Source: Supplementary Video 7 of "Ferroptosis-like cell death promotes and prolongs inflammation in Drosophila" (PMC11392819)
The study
The authors injure the ventral epithelium of living Drosophila embryos, with a laser, a needle or UV on one cell, and film how cells die and how macrophages (the embryo's immune cells) deal with them.

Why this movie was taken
It is a close view of macrophages near one epithelial cell irradiated with a focused 405 nm laser (about 40-60 s). Macrophages express lifeact-GFP (green, actin). Far-red annexin V (white), a dye that labels dying cells and their debris, was injected into the space outside the epithelium beforehand. The epithelium carries a red label that is not displayed, so healthy epithelial cells are not seen. Left: maximum z-projections. Right: 3D renderings. The top row shows green and white, the bottom row white only. Embryos were normally at stage 15. The first frame is marked Pre-UV; after that the clock is hours:minutes:seconds, ending at 02:00:00. The frame interval is not stated. Scale bar 10 µm.

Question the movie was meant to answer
How do macrophages behave around a UV-irradiated cell, and what happens to that cell over time?

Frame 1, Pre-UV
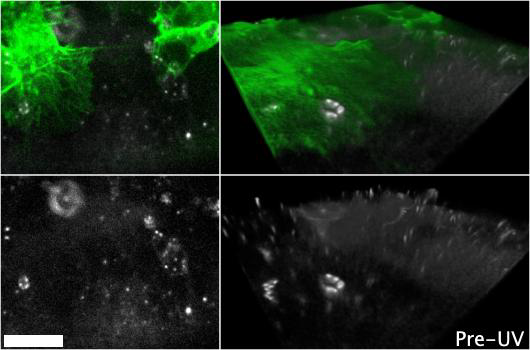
Two macrophages (hemocytes) are patrolling the thin, fluid-filled space beneath the ventral epithelium before any deliberate injury. The epithelium is present but undisplayed, so the empty area between them is not bare. One macrophage spreads a broad, thin lamellipodium toward this area, threaded with actin bundles that lifeact-GFP picks out; the bundles probably support the sheet as it explores. The other is more compact, with bright cortical actin around a dark interior, which could be a nucleus or a large vacuole.

Healthy cells keep phosphatidylserine on the inner leaflet of their membrane, out of reach of annexin V. Dying cells expose it, or rupture and let the dye in. Here annexin V marks scattered puncta, small clusters within or beside the macrophages and a larger ring next to the spread cell. These are probably corpses and debris from normal developmental death, some perhaps already engulfed, since embryonic macrophages routinely clear such material. A single frame cannot prove uptake. No annexin-labelled epithelial cell stands out in the gap, so this is the baseline.

The 405 nm laser will damage one epithelial cell. The test is when that cell becomes annexin-positive, whether it breaks up, and whether macrophages approach before or after it visibly dies.

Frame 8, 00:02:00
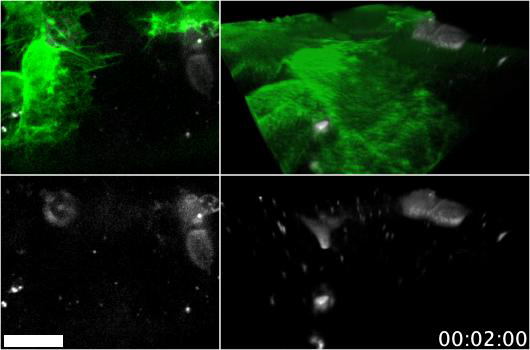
Within two minutes of irradiation, tissue beside the compact macrophage has become annexin-positive. A flat, faint patch shows in the 3D view as the clock starts, then annexin climbs steadily into two adjoining bodies, the smooth oval one becoming distinct last, at about 1:20. They could be two damaged cells, or parts of one. Annexin fills them diffusely rather than only outlining a surface, and it appears very fast. That favours a necrosis-like death over apoptosis, which usually takes longer to expose phosphatidylserine. In the study's SYTOX movie, a UV-irradiated epithelial cell likewise admits this membrane-impermeant dye within about two minutes, alongside annexin. Scrambling of lipids in a still-intact membrane is not excluded here, since necrotic cells can expose phosphatidylserine before they rupture (PMC10113483).

The compact macrophage withdrew during irradiation. The lobe it held toward the gap is gone when the clock starts, leaving a short line of faint annexin puncta. It then sends short actin processes to the first annexin-positive body, so it lies against or over the dying cell almost from the start; this is not recruitment from a distance. The spread macrophage keeps remodelling and extends thin processes into the gap, but its front barely advances. Another macrophage is pushing in behind it. The annexin-positive ring seen before injury persists, so it is unrelated to the UV.

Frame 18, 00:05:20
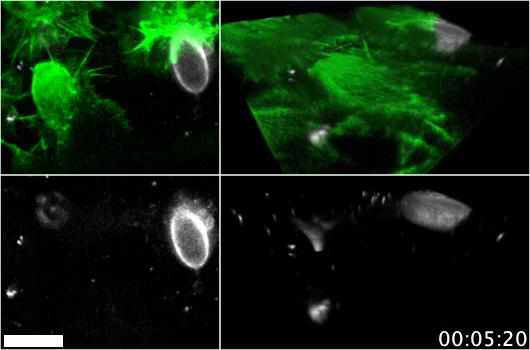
The irradiated cell now looks like one dying cell rather than two. The cleft between the annexin-positive bodies fades by about 3 minutes, and a single oval about 11 µm long takes their place, so the earlier pair were probably parts of one cell. The oval is no longer than the pair together, but it widens by about 1.5 µm between 3:20 and 5:20, which suggests swelling as in necrosis, though merging of the two parts could also explain it. From about 3:40 annexin concentrates into a bright rim, reporting phosphatidylserine in the cell's membrane. The interior also stays above background, which fits rupture, but membrane above and below contributes to a projection. The cell has not fragmented.

The adjacent macrophage responds after annexin appears: its actin brightens, and by 5:20 an arm lies along one flank of the corpse, probably the start of a phagocytic cup. Contact is likely but engulfment is not shown. The other macrophage rounds its dense body and pushes a thin lamella about 5 µm into the gap, not clearly aimed at the corpse.

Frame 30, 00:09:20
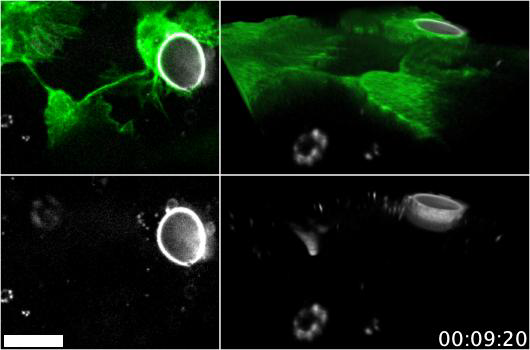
The irradiated cell keeps swelling without fragmenting. It widens from about 6 to 8 µm while its length barely changes, becoming rounder, which strengthens the case for osmotic swelling in a necrosis-like death. Annexin sharpens into a brighter, continuous rim. The end away from the adjacent macrophage carries a faint hollow ring on a thin annexin-positive stalk, clear by 7:00 and probably a bleb; another UV-killed cell in this study forms a string of such blebs. Puncta gather beside the corpse from about 6:00, and a second small ring sits on its edge by 9:20; these may be shed vesicles, but debris also floats past, so their origin is not shown.

The adjacent macrophage extends its hold. At 5:20 its actin was dense only at the corpse's near end and upper flank, but by 9:20 it follows the whole near flank, with weaker actin below, and the 3D view shows it curving under the corpse. This supports an early phagocytic cup, although the far side is bare.

The other macrophage replaces its short spikes with one actin-rich process, which lengthens from about 7:20 and bridges the gap by 8:40. A second strand links it back to the macrophage behind, and its dense body shrinks, probably under tension. The bridge ends where macrophage and corpse overlap in projection, so it could reflect attraction to the corpse or macrophage–macrophage contact.

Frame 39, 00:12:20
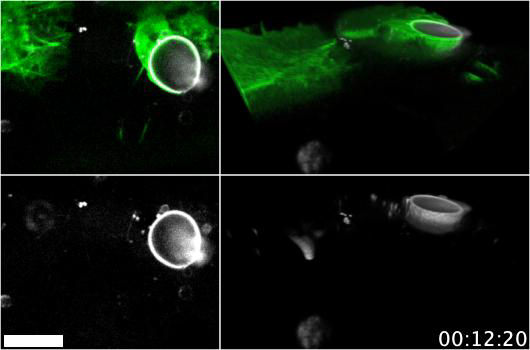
The bridging macrophage lets go rather than joining the corpse. Its process detaches on the corpse side by about 9:40 and collapses. The strand to the macrophage behind persists at 10:20 but has parted by 11:00, and the cell body then slips to the edge of the imaged volume, leaving only thin remnants. The bridge was therefore a transient contact. Contact followed by release resembles the collision and repulsion known between embryonic hemocytes (PMC4398973), although a failed reach for the corpse would look similar. The spread macrophage behind reorganises its actin without advancing.

The irradiated cell becomes slightly rounder, widening to nearly 9 µm, still without fragmenting. Annexin brightens at one spot, on the side away from the adjacent macrophage, as a hazy bulge with the nearby interior also brighter. This could be a local membrane tear admitting dye, or a bleb.

The adjacent macrophage retracts most of its spikes, but a band of actin still follows the corpse's near flank and underside. It therefore keeps a partial phagocytic cup without extending it, and the far side remains uncovered.

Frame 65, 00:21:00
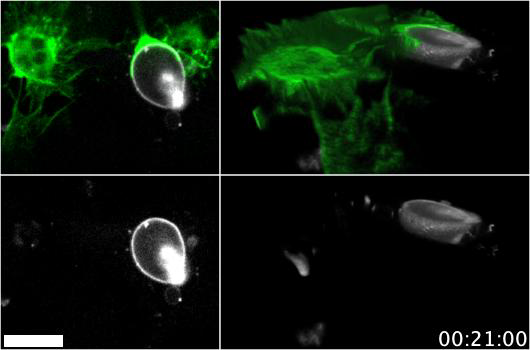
The irradiated cell stops looking like a passively swelling sphere and is drawn into a teardrop. It is almost round, about 9 µm across, until 16:40, then lengthens to roughly 12-13 µm by 18:00 and keeps this shape. The adjacent macrophage gathers at the blunt end, its actin narrowing from a broad body to a small bright cap on a thin stalk by 19:40. It is probably pulling on a corpse still anchored at its pointed end. The outline also gains about a tenth in area as it lengthens, so further swelling or a change of tilt contributes. The actin covers less of the corpse than before, so this looks like gripping rather than a closing cup.

At the pointed end, annexin intensifies and spreads into a dense internal patch. The rim dims, but so does the dye background, so bleaching may explain that. The patch's persistence argues against a transient bleb. It may mark a local tear, with dye binding internal membranes, or the original cell body: in the study's other UV movie, a dim balloon swells out of a flat, annexin-dense cell.

The distant macrophage spreads spikes into the gap, then by 21:00 condenses around dark vacuole-like spaces. Fine strands now reach toward the corpse, but contact is not evident.

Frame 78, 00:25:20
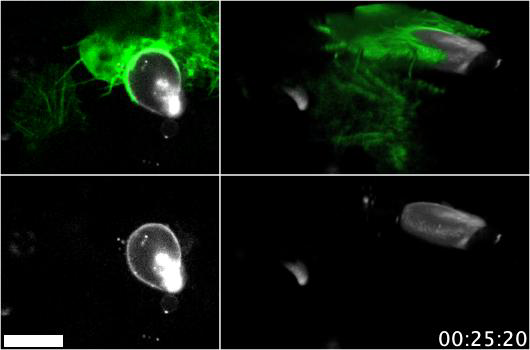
The distant macrophage now clearly recruits to the dying cell, more than 20 minutes after annexin first appeared. Its strands gather into one actin-rich arm by 22:20, which reaches the corpse's edge by about 23:00. The strand tethering its rear then lets go, and the rounded, vacuole-bearing body moves in, about 12 µm in just over four minutes. This order, protrusion first, then rear release and body translocation, suggests directed migration, although the cue could come from the corpse or from the macrophage already there.

On arrival, the arm becomes ruffled and actin extends down the corpse's near flank, so by 25:20 actin borders roughly half of the outline. This supports a partial phagocytic cup again, but the two macrophages' contributions cannot be separated and the pointed end remains uncovered.

The corpse keeps its teardrop shape and bright internal annexin patch, without fragmenting or shrinking. Behind the migrating cell, a thin, faint actin sheet, probably another macrophage's lamella, spreads into the vacated space.

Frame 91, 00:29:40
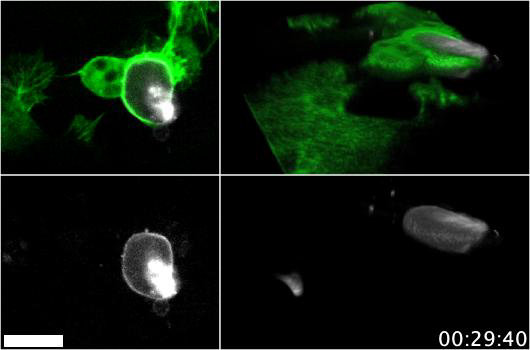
The macrophages now build a convincing phagocytic cup. A thin, continuous band of actin advances along the corpse's near flank to the edge of the annexin-dense pointed end by about 27:40, then slows. By 29:40 actin follows most of the outline, and the 3D view shows it wrapping the corpse's sides rather than merely overlapping it. The cup is still open at the pointed end, perhaps because the corpse remains anchored there. Meanwhile the corpse loses some of its taper and becomes blunter, probably squeezed by the cup, without fragmenting or clearly shrinking.

The recruited macrophage draws in most of its spikes and becomes a smooth, vacuole-bearing body pressed against the corpse, so its actin is probably now devoted to the cup. The macrophage on the other side thins to a strand and ruffles, but which cell owns each part of the cup remains unclear.

The lamella behind broadens until about 28:20, then a hole opens near its margin, leaving a detached-looking actin patch by 29:00. The 3D view shows the rest of the sheet still broad, so this macrophage is remodelling its front rather than withdrawing, and it has not joined the engulfment.

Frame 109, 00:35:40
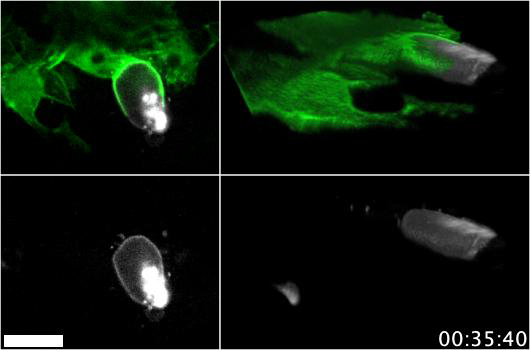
The phagocytic cup stalls instead of closing. Actin still reaches the pointed end along the near flank at 31:40, then recedes, and by 35:40 that end is bare on both sides, though the far-flank band persists. Thin actin over the brightest annexin could be hidden, but the retreat is clear where annexin is dim. Meanwhile the corpse broadens briefly, then stretches to about 12-13 µm and narrows by 34:40. Pulling by the macrophages against an anchored tip, or squeezing by the cup, could explain this. The corpse stays intact. A few annexin puncta appear around its blunt end by 35:40, perhaps shed membrane or nibbled fragments; their origin is not shown.

The recruited macrophage lengthens toward the macrophage behind, and a bright actin strand joins them at 32:40-33:40. That contact may add tension or divert actin from the cup. The recruited cell then flattens, while the macrophage on the other side loses its strand and spreads, so both become less compact around the corpse.

The lamella behind re-forms as a dense sheet, with an arm reaching toward the formerly detached patch by 35:40.

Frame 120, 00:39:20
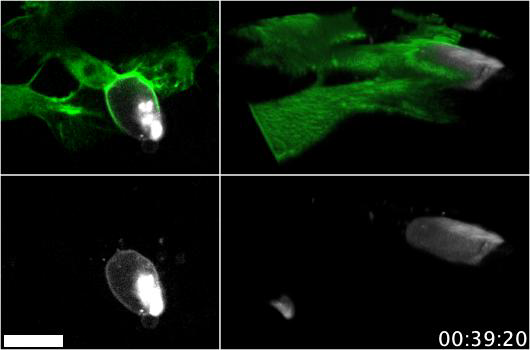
The macrophage behind now makes a renewed attempt to reach the dying cell. It fills the gap in its front, and by 37:00 the arm and sheet have become one fan-shaped lamella threaded with roughly parallel actin bundles. The fan comes close to the corpse by 37:40, and a few bundles appear to touch its near flank at 38:00-38:40. The bundles then gather into one short, bright mass while the surrounding sheet thins, suggesting contraction after protrusion. By 39:20 a concave, actin-rich edge and a fine strand link this macrophage to the recruited one, probably under tension. Firm contact with the corpse is not shown, since the 3D view suggests the fan may run at another level.

The existing cup neither closes nor collapses: actin thickens at the corpse's blunt end, but the pointed end stays bare. At 39:20 a small peak in the annexin outline coincides with that thickened actin, suggesting local pulling. The whole corpse moves by about 2 µm, but most of this continues the slow drift of the tissue and is not evidence of a pull. It remains intact, without obvious shrinkage.

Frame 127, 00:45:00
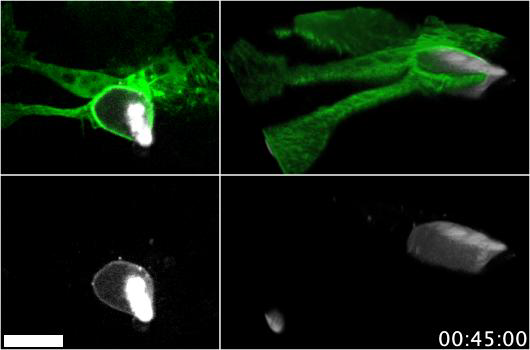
The macrophage behind finally gets hold of the dying cell. Its actin mass re-extends toward the corpse from 40:00, and by 43:00 an arm appears to join the actin at the corpse's near flank, beside the recruited macrophage. The remaining fan then withdraws, and by 45:00 the spiky arm is a smooth, narrow cable that splays where it attaches. The corpse shortens and bulges toward this attachment. This suggests the arm is transmitting tension, directly or through the recruited macrophage's cup. The corpse also moves almost 2 µm that way, but its dense end moves equally and at the pace of the earlier tissue drift, so the change of shape is the better evidence.

The cup also recovers from its stall: actin again reaches the annexin-dense end along the near flank and thickens along the far one, leaving little more than the tip bare. The macrophage beyond the corpse ruffles, briefly forms small actin rings, then concentrates actin against it, while the recruited cell stretches out, its dark vacuole-like spaces in a row. Several macrophages thus probably share one corpse.

The annexin-dense lobes merge into a continuous mass, consistent with continued dye entry. The corpse has still not fragmented.

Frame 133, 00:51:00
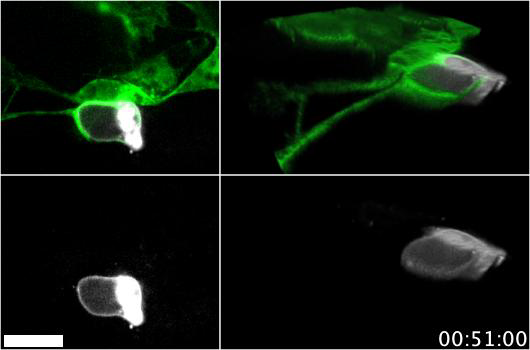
The phagocytic cup comes close to enclosing the corpse's outline, then partly reopens. Actin extends along both flanks close to the pointed tip between about 47:00 and 49:00, though one broad face remains bare in the 3D view. By 51:00 actin has faded from much of the far flank and is concentrated at the blunt end and against the recruited macrophage. Advance is therefore reversible, and the anchored tip may be what prevents closure.

The macrophages also change how they hold the corpse. The recruited cell draws in its long body and rounds up against the near flank, while its rear and the neighbouring cable thin to fine strands, probably still under tension. The macrophage beyond the corpse ruffles and briefly forms actin rings, then withdraws its lamella by 50:00-51:00, leaving smooth, arched strands.

The corpse flattens against the recruited cell from 50:00. Its blunt end moves about 1 µm farther toward the cable than its dense end, beyond their shared drift, which fits a pull but supports anchorage only weakly. The annexin-dense end broadens, making a waist. The faint ring that had hung beyond the tip fades by 50:00, and a punctum sits at the tip by 51:00. The corpse remains in one piece.

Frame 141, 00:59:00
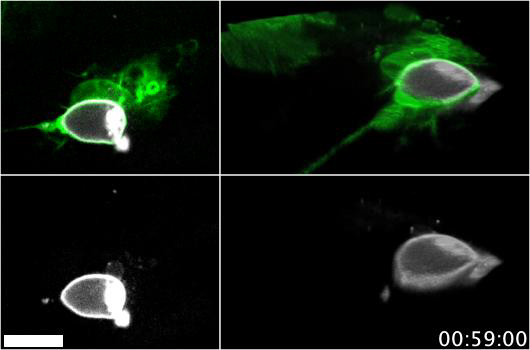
The recruited macrophages now bite at the dying cell as well as wrapping it. From 52:00 actin thickens at the blunt end, and by 54:00 it has drawn that end into an annexin-positive neck tipped with puncta, with actin spikes radiating around it. The neck then smooths away, and by 59:00 a small annexin-positive piece lies about 3 µm from the corpse along the actin process. This looks like nibbling (trogocytosis), although uptake of the piece is not shown, and it strengthens the case that macrophages produced some earlier puncta. A faint annexin-outlined sphere about 3 µm wide also lies within the recruited macrophage's outline, beside the corpse, by 57:00. It could be a bleb or engulfed material.

The main body becomes a smooth egg as its annexin rim brightens, perhaps partly because bleached dye is replaced under less frequent imaging. Actin again borders both flanks, and the old anchored tip becomes a rounded knob beyond a constriction. The cup may be closing at this waist, leaving the tip outside, but separation is not evident.

The arched strand on the far side detaches, thickens and recoils by 54:00-55:00, suggesting released tension. The macrophage beyond the corpse, from whose side it parted, forms a small actin ring by 59:00, possibly a separate uptake cup.

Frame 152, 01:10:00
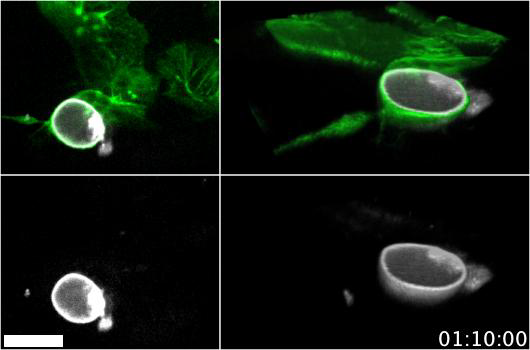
The macrophage arm pulls on the corpse in cycles, then slackens. The gripped end is drawn to a point at 01:01, relaxes by 01:03, and is drawn out again to about 12 µm at 01:05. From 01:06 the broad actin attachment thins to fine strands; the gripped end springs back by about 3 µm within three minutes of 01:05, and the corpse becomes a sphere of about 9 µm by 01:10. This supports tension from the arm, and the rapid rounding suggests an elastic or swollen body still under pressure.

Small annexin-positive bits keep turning up along the arm: at 01:05 one sits just off the drawn-out point while others lie farther along. By 01:10 one is about 4 µm from the corpse, within a swelling of the arm, although part of that gap is the corpse's own recoil. Repeated nibbling is therefore likely, though internalisation is unproven.

A thin actin rim now follows most of the main body, with the old anchored tip left outside as a dimmer knob on a narrow neck. The cup may be closing there, but the knob remains close and severing is not shown.

The recruited macrophage flattens against the corpse while broad lamellae from other macrophages spread nearby, possibly at another level. The small actin ring in the macrophage beyond the corpse had vanished by 01:01, with no visible cargo, weakening my uptake-cup suggestion.

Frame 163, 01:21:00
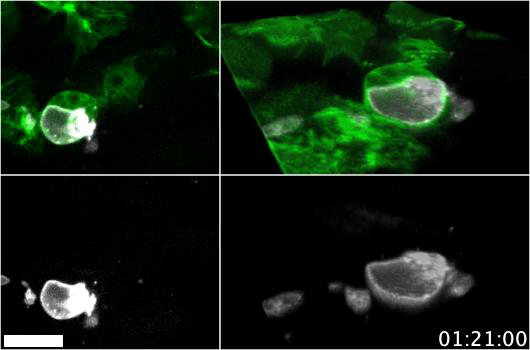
The dying cell now visibly fragments, and macrophages appear to tear the pieces away. The corpse stays nearly spherical until 01:14, while the thinned arm remains attached, so its earlier slackening was not release. From 01:15 the corpse becomes angular. Its outline spreads by about a fifth to 01:17, when it is also dented, suggesting a softer, flattening body through lost internal pressure, added force or both. By 01:19 an annexin-positive tail several micrometres long extends toward the arm. By 01:20 it has come away as a ribbon at least 6 µm long, and by 01:21 separate pieces lie there, one surrounded by the dense actin of the arm-side macrophage, which has spread in. This is strong evidence for trogocytosis, although complete uptake is not resolved.

The recruited macrophage rounds into a vacuole-bearing dome that fits the dent, and its link to the cell behind fades. Its actin outline is continuous with the rim around the corpse, which is smaller again by 01:21, suggesting that this cell now holds most of it, perhaps in a nearly closed phagosome. Annexin fills much of the corpse's formerly anchored side, but the dimmer knob remains outside, so complete engulfment is not shown.

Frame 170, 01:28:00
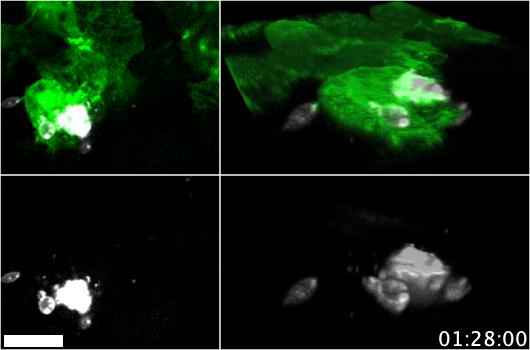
The dying cell finally collapses, and the arm-side macrophage moves in over what remains. At 01:22-01:23 the corpse still has a hollow, rimmed part. By 01:25 that chamber has shrunk to a small lobe on a dense, annexin-positive mass, which is about 6 µm across by 01:28. The corpse has probably burst or been squeezed empty, concentrating its annexin-bound membranes; shrinkage inside a phagosome is less likely but not excluded.

The arm-side macrophage surges along the corpse with strong actin from 01:22, then draws its body in behind. The last of the chamber pinches off beside the dense mass as a ring about 3 µm wide by 01:28, surrounded by this cell's actin, so it may be an engulfed fragment. A separate oval lies over this cell at 01:23-01:24, with a fine annexin-positive strand between it and the corpse at 01:22. It emerges at the cell's rear by 01:26 and is left outside, touching it only at a tip. It can be followed back to the ribbon torn off at 01:20, so a torn piece is not necessarily kept by the macrophage that pulls it away.

The recruited macrophage's dome is no longer distinct, which weakens my suggestion that it held most of the corpse in a phagosome. Other lamellae fill the gap, and the knob remains outside.

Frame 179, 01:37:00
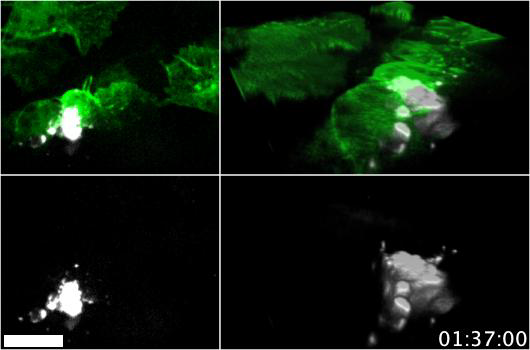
The macrophages now break the collapsed corpse into smaller debris while regrouping around it. Puncta spread from the dense annexin-positive mass around 01:33-01:35, some lying along macrophage processes, and by 01:37 the mass has narrowed from about 6 to 4 µm. This is probably continued tearing, or squeezing of ruptured membrane, though rotation could account for some narrowing. The neighbouring ring keeps its form until 01:33, then breaks into bright pieces around a dimmer remnant by 01:35. That could be processing inside a phagosome, but actin around it is now weak, so my suggestion that it was engulfed remains unproven.

The broad lamellae withdraw from the gap by 01:33. The actin beside the corpse resolves into a bright dome capping one end of the mass and a dimmer, rounded body near the ring, probably two macrophages sharing the debris. A third spreads alongside, and another extends a lamella and fine strand toward it by 01:37. The mass's far end and the dim knob remain uncovered, so clearance is incomplete.

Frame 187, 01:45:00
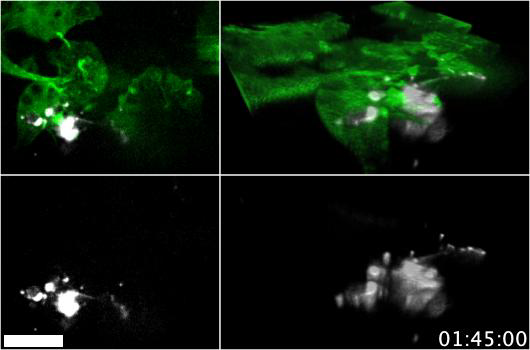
One macrophage now leaves the collapsed corpse, taking annexin-positive debris with it. At 01:38 the actin-rich dome sends out long lateral processes. By 01:40 the dome has dispersed while puncta break out around the dense mass, and from 01:41 a thin, broad lamella fans away from it. By 01:44 faint debris lies at this cell's rear, about 6 µm beyond the edge of the mass, still joined to it by a fine annexin-positive strand. The strand is probably a membrane tether drawn from the corpse as the cell migrates, although a debris-coated retraction fibre would look similar. The migrating cell is probably the dome macrophage, but could be its neighbour.

The vacuole-bearing macrophage on the other side keeps several bright fragments within or against its body, with concentrated actin between them and the mass, so debris is being divided between cells. Another macrophage spreads in from behind from 01:41 and curls its actin, but does not clearly contact the corpse. The mass shortens to about 4-5 µm, and the dim knob remains, so clearance is still incomplete.

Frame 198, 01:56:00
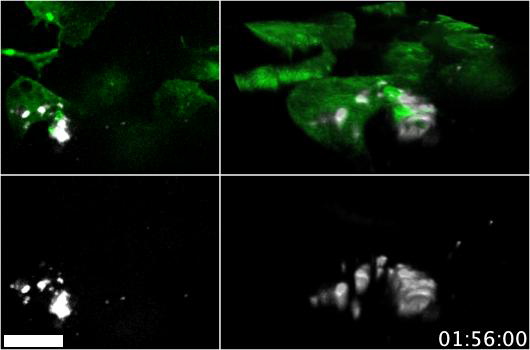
One macrophage is left working on the collapsed corpse while the others disengage. The migrating cell stretches the annexin-positive tether to about 9 µm by 01:47. The tether breaks by 01:49, leaving a short stub on the mass, and this cell withdraws away from the corpse. The debris at its rear then fades within minutes to a few isolated puncta, so it probably dropped much of that load; dispersal or loss from focus could also explain the fading. The macrophage that spread in from behind retracts as well, leaving a gap.

The remaining vacuole-bearing cell forms a smooth dome, and its annexin-positive fragments now lie well separated within its outline in the 3D view. That makes uptake more likely, and they are probably in phagosomes. It still grips the mass through a narrow process: actin bands cross the mass around 01:51, then condense into a bright patch on the near side by 01:54-01:56. Cell and mass shift together by 1-2 µm, from pulling or tissue drift.

The mass keeps its length but narrows from nearly 4 to about 3 µm, and the knob dims, so clearance continues piecemeal and remains incomplete.

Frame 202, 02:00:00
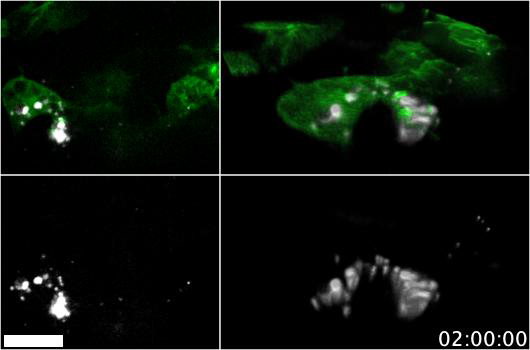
The remaining macrophage keeps dismantling the collapsed corpse, though its grip weakens. The bright actin patch against the annexin-positive mass thins by 01:58 and leaves only small spots by 02:00. Small annexin-positive puncta still line the narrow process between mass and cell body. They are probably pieces being drawn inward, but their transport is not resolved. One larger fragment inside the dome is now rounder, consistent with cargo in a phagosome, which strengthens the case for uptake without showing digestion.

The neighbouring macrophage's edge thins and breaks up, leaving the dome's near side free by 02:00. The distant cell that left the corpse ruffles and spikes around 01:59, then condenses its actin without returning. A few puncta lie at its edge, so it may have kept some debris.

The mass is about 4 µm long and 3 µm wide, almost unchanged in these last minutes. The dim knob is no longer distinguishable, though whether it was cleared or lost from view is unclear. Two hours after injury, the corpse has been pulled apart and shared in pieces, not engulfed whole, and clearance remains unfinished.

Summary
Macrophages patrol beneath the ventral epithelium, extending actin-rich lamellae. Within two minutes of irradiation, one epithelial cell becomes annexin-positive; by 9:20 it has swollen into a rimmed balloon without fragmenting, which favours necrosis over classical apoptosis. A macrophage already against it spreads actin along one flank by 9:20, then withdraws to grip one end as the corpse becomes a teardrop by 18:00. A second arrives at about 23:00-25:20, and by 29:40 actin wraps most of the corpse. The cup then stalls, recovers by 45:00, nearly encloses the outline at 47:00-49:00 and partly reopens, perhaps because the corpse's tip is anchored. A third macrophage attaches an arm by about 43:00. The arm pulls in cycles, and a small piece separates by 59:00. At 1:10 the relaxed corpse is nearly spherical; it dents by 1:17, loses a ribbon by 1:20 and collapses by about 1:28. Macrophages then divide the debris. By 2:00:00 one holds fragments probably inside it, beside a remaining mass of about 4 by 3 µm.

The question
The movie answers partly. The irradiated cell becomes annexin-positive within two minutes, swells, stays whole for nearly an hour, then loses pieces and collapses (21:00, 45:00, 1:21:00, 2:00:00). One macrophage lies against it almost as annexin appears; a further cell migrates in more than 20 minutes later. Several wrap, pull and tear it without sustained whole-cell engulfment, and some leave before clearance finishes. The 3D view at 45:00 shows the open cup, and those at 1:21:00 and 2:00:00 show separated pieces. The study's SYTOX movie supports necrosis for such cells, but this movie alone does not prove the death mode, the attracting signal, complete internalisation or digestion. One irradiated cell without an unirradiated control cannot show that UV caused the recruitment.

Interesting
First, the corpse has two compartments: a dim, annexin-rimmed balloon and a dense end. After the balloon collapses, mainly dense material remains. The balloon may be a giant necrotic bleb and the dense part the original cell body. This is fairly likely, because in the study's other UV movie a dim balloon swells from a flat, annexin-dense cell and is carried off by about 35 minutes, leaving the dense part behind. Nuclear and membrane markers with propidium iodide would test it.

Second, the cup advances and retreats repeatedly while the tip stays bare. Macrophages often envelop UV-killed cells in one or two large cups (PMC7262594), so this slow, piecemeal outcome needs explaining. Residual attachment to epithelial neighbours may block whole-cell engulfment and favour trogocytosis; low target tension also favours it in culture (PMC12716991). The reversals are clear, the cause is a guess. Labelling E-cadherin and cutting the attachment should show whether the cup then closes; a pH-sensitive label in the target cell would confirm uptake.

Third, actin cables link macrophages to the corpse and to each other, and the gripped end springs back about 3 µm as the arm thins after 1:05. Neighbours may pull cooperatively or compete. Tension is fairly likely, cooperation uncertain. Laser-cutting a cable, or inhibiting myosin II in macrophages only, would test both.

